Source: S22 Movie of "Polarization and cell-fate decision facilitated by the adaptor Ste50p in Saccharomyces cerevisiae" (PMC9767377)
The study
The authors expose yeast cells to the mating pheromone α-factor and follow single cells by time-lapse microscopy. They ask where Ste50p, an adaptor in the pheromone signalling pathway, is found in the cell, how its amount changes, and how this relates to what each cell does. Pheromone can make yeast grow a mating projection, called a shmoo.

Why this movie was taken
It is one of a set of example movies of cells treated with 2 µM α-factor, including mother/daughter pairs. The strain is ste50Δ bar1Δ, carrying a low-copy plasmid with GFP-tagged STE50 under its natural promoter. Left panel: Ste50-GFP fluorescence (green; brighter means more Ste50p). Right panel: the same field in DIC, showing cell shape. The paper describes imaging every 10 min for 8-12 h, and eight hours for this set; no clock or scale bar is visible in the two frames seen.

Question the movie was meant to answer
Under pheromone, what does each cell of the pair do over time, and how does its Ste50-GFP signal behave?

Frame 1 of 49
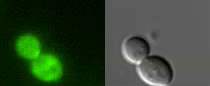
These two attached budding yeast cells are probably a mother, the larger oval one, and her smaller, rounder daughter. From other work, α-factor binds the receptor Ste2 and frees Gβγ, which recruits the scaffold Ste5 and activates Ste20, in concert with Cdc42. Ste20 then switches on the kinase cascade Ste11, Ste7 and Fus3/Kss1. Ste50p binds Ste11 and helps bring it to the membrane through Cdc42 and Opy2, so its amount and position could affect how strongly a cell signals. The output is G1 arrest, mating-gene expression and polarised growth into a shmoo. Without the Bar1 protease, these cells cannot degrade the pheromone in the usual way, so the stimulus should persist. Tagged Ste50p is their only Ste50p, although plasmid copy number may differ between cells. The experiment asks whether mother and daughter respond alike and whether Ste50p tracks their behaviour.

At this point neither cell has a projection or new bud; both have smooth outlines and meet at a narrow junction, consistent with a division that is finishing or just finished. Both contain abundant Ste50p, spread unevenly through the cytoplasm and slightly brighter in the larger cell, perhaps partly because it is thicker. The smaller cell also holds a small concentration of Ste50p right beside the junction. This is probably a remnant of polarity or division machinery at the old neck, though it could be an early polarity patch.

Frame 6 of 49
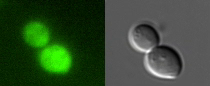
The two cells now differ more in Ste50p: over about 50 min at the stated 10-min interval, the larger cell's Ste50-GFP signal climbs by roughly 8%, all in the second half, while the smaller cell's falls by about 15%, mostly in the first 30 min. Background brightness also rises and the smaller cell barely grows, so neither background nor growth dilution easily explains opposite trends in neighbouring cells. The larger cell is probably making Ste50p faster than it loses it, perhaps through pheromone-induced expression, higher plasmid copy number or slower turnover; the frames cannot separate these.

The smaller cell's Ste50p patch beside the junction persists for one more frame, then loosens into a faintly brighter side, so it did not hold as a growth site.

Neither cell has budded, consistent with G1 arrest but still early to prove it. The larger cell's far end is slightly angular, without clear extension or local Ste50p enrichment, so a shmoo site remains uncertain.

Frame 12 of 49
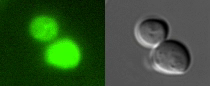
The smaller cell appears to be starting polarised growth. After staying nearly round for most of the hour, it pushes out a broad shoulder on its free flank in the last two frames. Ste50p becomes patchy at the same time, with a brighter area toward that side that sits partly inside the cell rather than tightly on the cortex. Cdc42-directed secretion is probably remodelling the wall there, with Ste50p perhaps gathering near the signalling site. The shoulder could become a shmoo or a bud, and its breadth doesn't settle which.

The larger cell keeps accumulating Ste50p until its signal saturates the display, which would hide any local enrichment, and its outline enlarges by about a tenth. In the last frame a faint, out-of-focus outgrowth appears on its flank near the junction, most likely a new bud emerging above or below the focal plane. If so, this cell has passed Start despite the pheromone. The smaller cell's Ste50p rises by under a fifth and only late, so the cell with less Ste50p is the first to change shape, though by only about one frame.

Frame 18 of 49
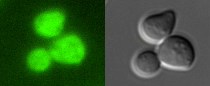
The two cells have taken opposite paths: the smaller one is making a shmoo while the larger one buds. Over about an hour, the smaller cell's shoulder sharpens into a tapered projection that stays continuous with the body, without a bud neck, as expected when pheromone signalling keeps Cdc42-directed secretion focused on one site. Its Ste50p rises as the tip extends, mostly in the latter half, but spreads through the cell without a clear tip patch.

The larger cell's outgrowth is now clearly a bud. It enlarges quickly, rounds up, comes into focus and fills with Ste50p, confirming that this cell has passed Start despite pheromone. The mother's own Ste50p falls out of saturation, clearly from about midway and by about a fifth overall. Mother and bud together cover some 40% more area by the end, so sharing Ste50p with the bud probably contributes, perhaps with reduced synthesis or faster turnover; bleaching alone would not spare the brightening shmooing neighbour. A brighter Ste50p area briefly lies near the bud junction, but its meaning is uncertain.

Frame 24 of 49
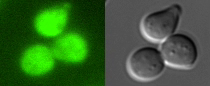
The smaller cell stays committed to the shmoo. Its tapered projection narrows and lengthens into a thin, slightly bent tip, as expected if Cdc42-directed secretion stays focused on a small wall area. Ste50p climbs until the cell body saturates the display, so further rises there would be hidden. Ste50p also extends into the tip, sometimes as a faint spot at the very end. The tip is dimmer than the body, at least partly because it is thin, so true enrichment there is unproven.

The other cell's bud swells evenly toward its mother's size, growing faster early and then slowing, which fits isotropic bud growth. Its Ste50p stays similar or rises slightly despite the larger volume, so the bud's total Ste50p must increase. The mother's signal falls mainly in the first half, especially on the bud-facing side, and then roughly levels off. Transfer through the neck plus continued synthesis would explain this better than a general shutdown of Ste50p production. Separation isn't yet evident.

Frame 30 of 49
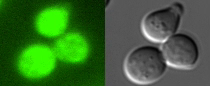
The new daughter, formerly the bud, is now probably a separate cell with its own Ste50p balance. She enlarges steadily past her mother's size, and her Ste50p, level with her mother's at first, rises from about 20 min into this hour until much of the cell saturates the display. The mother's signal fluctuates without a net rise, so a freely shared cytoplasm is unlikely from about the time their signals part; cytokinesis has probably finished, although the cells still touch. The daughter is probably making Ste50p faster than growth dilutes it, perhaps through pheromone-induced expression. Neither cell has a new bud or projection, which fits G1 arrest or simply ordinary G1 growth.

The shmooing cell's body stays saturated, but its projection lengthens little and its end becomes a blunt knob behind a slight narrowing. Ste50p sits as a spot in this knob during the first half hour, then fades into the background within about 20 min. Polarised growth may be stalling or shifting as the projection matures, though focus drift could also explain the loss, and the narrowing does not establish a bud neck.

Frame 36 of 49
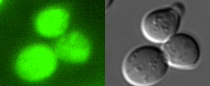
The shmooing cell's polarised growth has stalled. Over about an hour its projection neither lengthens nor swells, so the end knob is probably not a growing bud. Ste50p withdraws from the shoulder beneath the projection, leaving a rounder bright body, while a curved boundary becomes clearer inside the cell at the projection's base and the interior turns granular. The cytoplasm may be pulling back from the tip, or new wall or a vacuole may be excluding Ste50p there; focus drift could contribute. The body retains its strong Ste50p signal, arguing against lysis of the whole cell.

The daughter keeps enlarging and becomes more oval. Her Ste50p saturates more of the cell until late, so synthesis is at least keeping pace with growth; the slight final dimming is within flicker. The mother grows only slightly, and her patchy Ste50p fluctuates without a clear trend. Neither buds or forms a projection: continued enlargement without budding increasingly suggests G1 arrest in the daughter, but high Ste50p alone has not yet produced a shmoo.

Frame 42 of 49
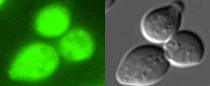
The daughter has now switched from even enlargement to polarised growth and is starting a shmoo. Her length holds for the first 20 min and then grows steadily at constant width, and over the last 20-30 min she tapers at the end away from her mother, with no neck, which favours a shmoo over a bud and supports G1 arrest. Cdc42-directed secretion has probably settled on that wall region. Before this, Ste50p briefly crowds against her junction with her mother, building over 10-20 min and gone 10 min later. It may have been a transient polarity patch at the old division site, abandoned for the opposite end, though a shifting vacuole or overlapping light could look similar.

Her Ste50p built up well before this shape change. It now fills the taper without a clear tip patch, and her body drops partly out of saturation late; dilution by growth, slower synthesis or focus could explain this.

The mother's Ste50p shifts in bright patches without a trend beyond flicker, while she enlarges by about 7%. The straight flank she has kept for hours begins to tilt, which isn't a projection.

The first shmoo remains stalled: Ste50p stays strong in its body and undetectable in the tip. A brief notch in the signal at the projection base could be a moving vacuole excluding Ste50p.

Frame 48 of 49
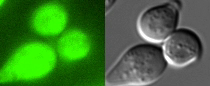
The daughter has committed to a shmoo. Over about an hour her taper lengthens steadily into a broad, neckless projection until its tip leaves the field, as expected if Cdc42-directed secretion keeps adding wall at one site. Her body returns to saturation within 20-30 min and stays there, so the earlier dimming was temporary and Ste50p synthesis is probably keeping up with growth. The projection becomes dimmer than the body, with a small darker patch inside it late on. Thinness, or a vacuole excluding Ste50p, could explain this; tip enrichment isn't visible, but the very end can no longer be judged.

The mother still has no clear bud or shmoo, more than three hours after her bud's signal separated from hers, so she too is probably held in G1 without polarising. Her straight flank keeps tilting, by roughly 20° over this hour, as her daughter elongates beside her; she is probably rolling or being pushed, though local wall remodelling could contribute. Her patchy Ste50p shows no net change.

The first shmoo remains stalled. Its body gradually slips partly out of saturation while the daughter brightens, suggesting slower synthesis, turnover or local defocus. Three related cells thus share one stimulus but differ in timing and outcome.

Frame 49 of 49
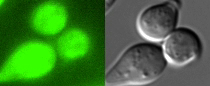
Over these last 10 minutes the three cells hold their states. The daughter remains a neckless shmoo with Ste50p saturating her body, while the darker patch inside her projection fills in. Her granules also rearrange, so a shifting vacuole or other organelle probably excluded Ste50p there, although a focus change could do the same. Her tip is still out of view.

The first shmoo doesn't resume extension, and its body remains rich in Ste50p. The mother keeps her flattened flank without a clear bud or projection; her small shift in Ste50p brightness is within flicker.

Across the movie, one cell shmooed directly, while its partner budded first and her daughter shmooed hours later. Ste50p rose during or before both shmoos, but it also rose in the partner before she budded. Abundance alone therefore doesn't predict fate here; whether a cell's G1 arrest holds probably matters too.

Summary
In yeast, α-factor acts through Ste2 and Gβγ to a Ste11-Ste7-Fus3/Kss1 cascade, driving G1 arrest and Cdc42-polarised growth. Ste50p helps deliver Ste11 to the membrane. Times assume 10-min frames.

At 0 min, two attached cells, probably a mother and her smaller daughter, contained similar Ste50p. The larger cell accumulated more, while the smaller first lost about 15%, yet by about 110 min the larger was budding. Meanwhile the smaller cell began a shoulder at about 100 min that became a tapered shmoo by 170 min, as its Ste50p rose. Its projection lengthened until about 230 min, then stalled while the body stayed Ste50p-rich.

The budding mother's Ste50p fell while her bud filled. Their signals parted from about 250 min, when the new daughter probably became separate; by 290 min she was larger than her mother and richer in Ste50p. She enlarged evenly until roughly 370-390 min, after a brief Ste50p patch at her junction, tapered by 410 min and formed a broad shmoo that left the field at about 450 min. Her mother formed no further bud or clear shmoo.

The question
The movie answers partly. Cell behaviour is clear: the smaller original cell shmooed directly (frames 11-24), whereas the larger budded first (frames 12-24) and then neither budded nor clearly shmooed (frames 26-49). The daughter born during the movie shmooed later (frames 40-49).

Ste50p rose alongside the first shmoo and before the second, and stayed lower in the non-shmooing mother after division. However, the budding cell was brightest at frame 12, and the first shoulder began while Ste50p was modest, so abundance alone did not predict fate. Display saturation hides peak levels and possible tip patches. This is one small lineage, so cause remains untested.

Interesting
1. The larger cell budded late despite persistent pheromone. Both cells were unbudded at the start, and mothers normally leave the Whi5-retaining part of G1 almost at once (PMC2756959), so more than 100 min without a bud suggests that pheromone delayed her and she slipped through. Slow growth or an unknown α-factor addition time could also explain it. At a much lower dose (7 nM), bar1Δ mothers that escape arrest keep ignoring pheromone while most daughters shmoo (PMC9917509). The shmooing daughter fits that, but this mother did not bud again in nearly four hours. Imaging Whi5 export with a Fus3 activity reporter would separate these.

2. The first shmoo's tip stalled, and its Ste50p spot was lost about 30-50 min later while the cell body stayed bright (frames 30-49). The study describes sister movies as showing Ste50p at the shmoo until it matures, so this may be maturation. The cytoplasm may instead have retracted, or new wall or a vacuole may have excluded Ste50p. I am confident of the stall, less so of the exclusion because the tip is thin and focus drifts. Z-stacks with plasma-membrane, wall and vacuole markers would test it.

3. The daughter accumulated Ste50p and enlarged well before polarising, while her mother stayed dimmer and unpolarised. Unequal Ste50p could set response timing, or plasmid inheritance and daughter-specific expression could merely accompany it. In a sister movie both cells of a pair brightened strongly, yet the mother shmooed and the daughter did not, so neither being a daughter nor a rise in Ste50p fixes the outcome. I hold this tentatively. Integrated STE50-GFP, inducible dosing and unsaturated imaging of many pairs would test causality.

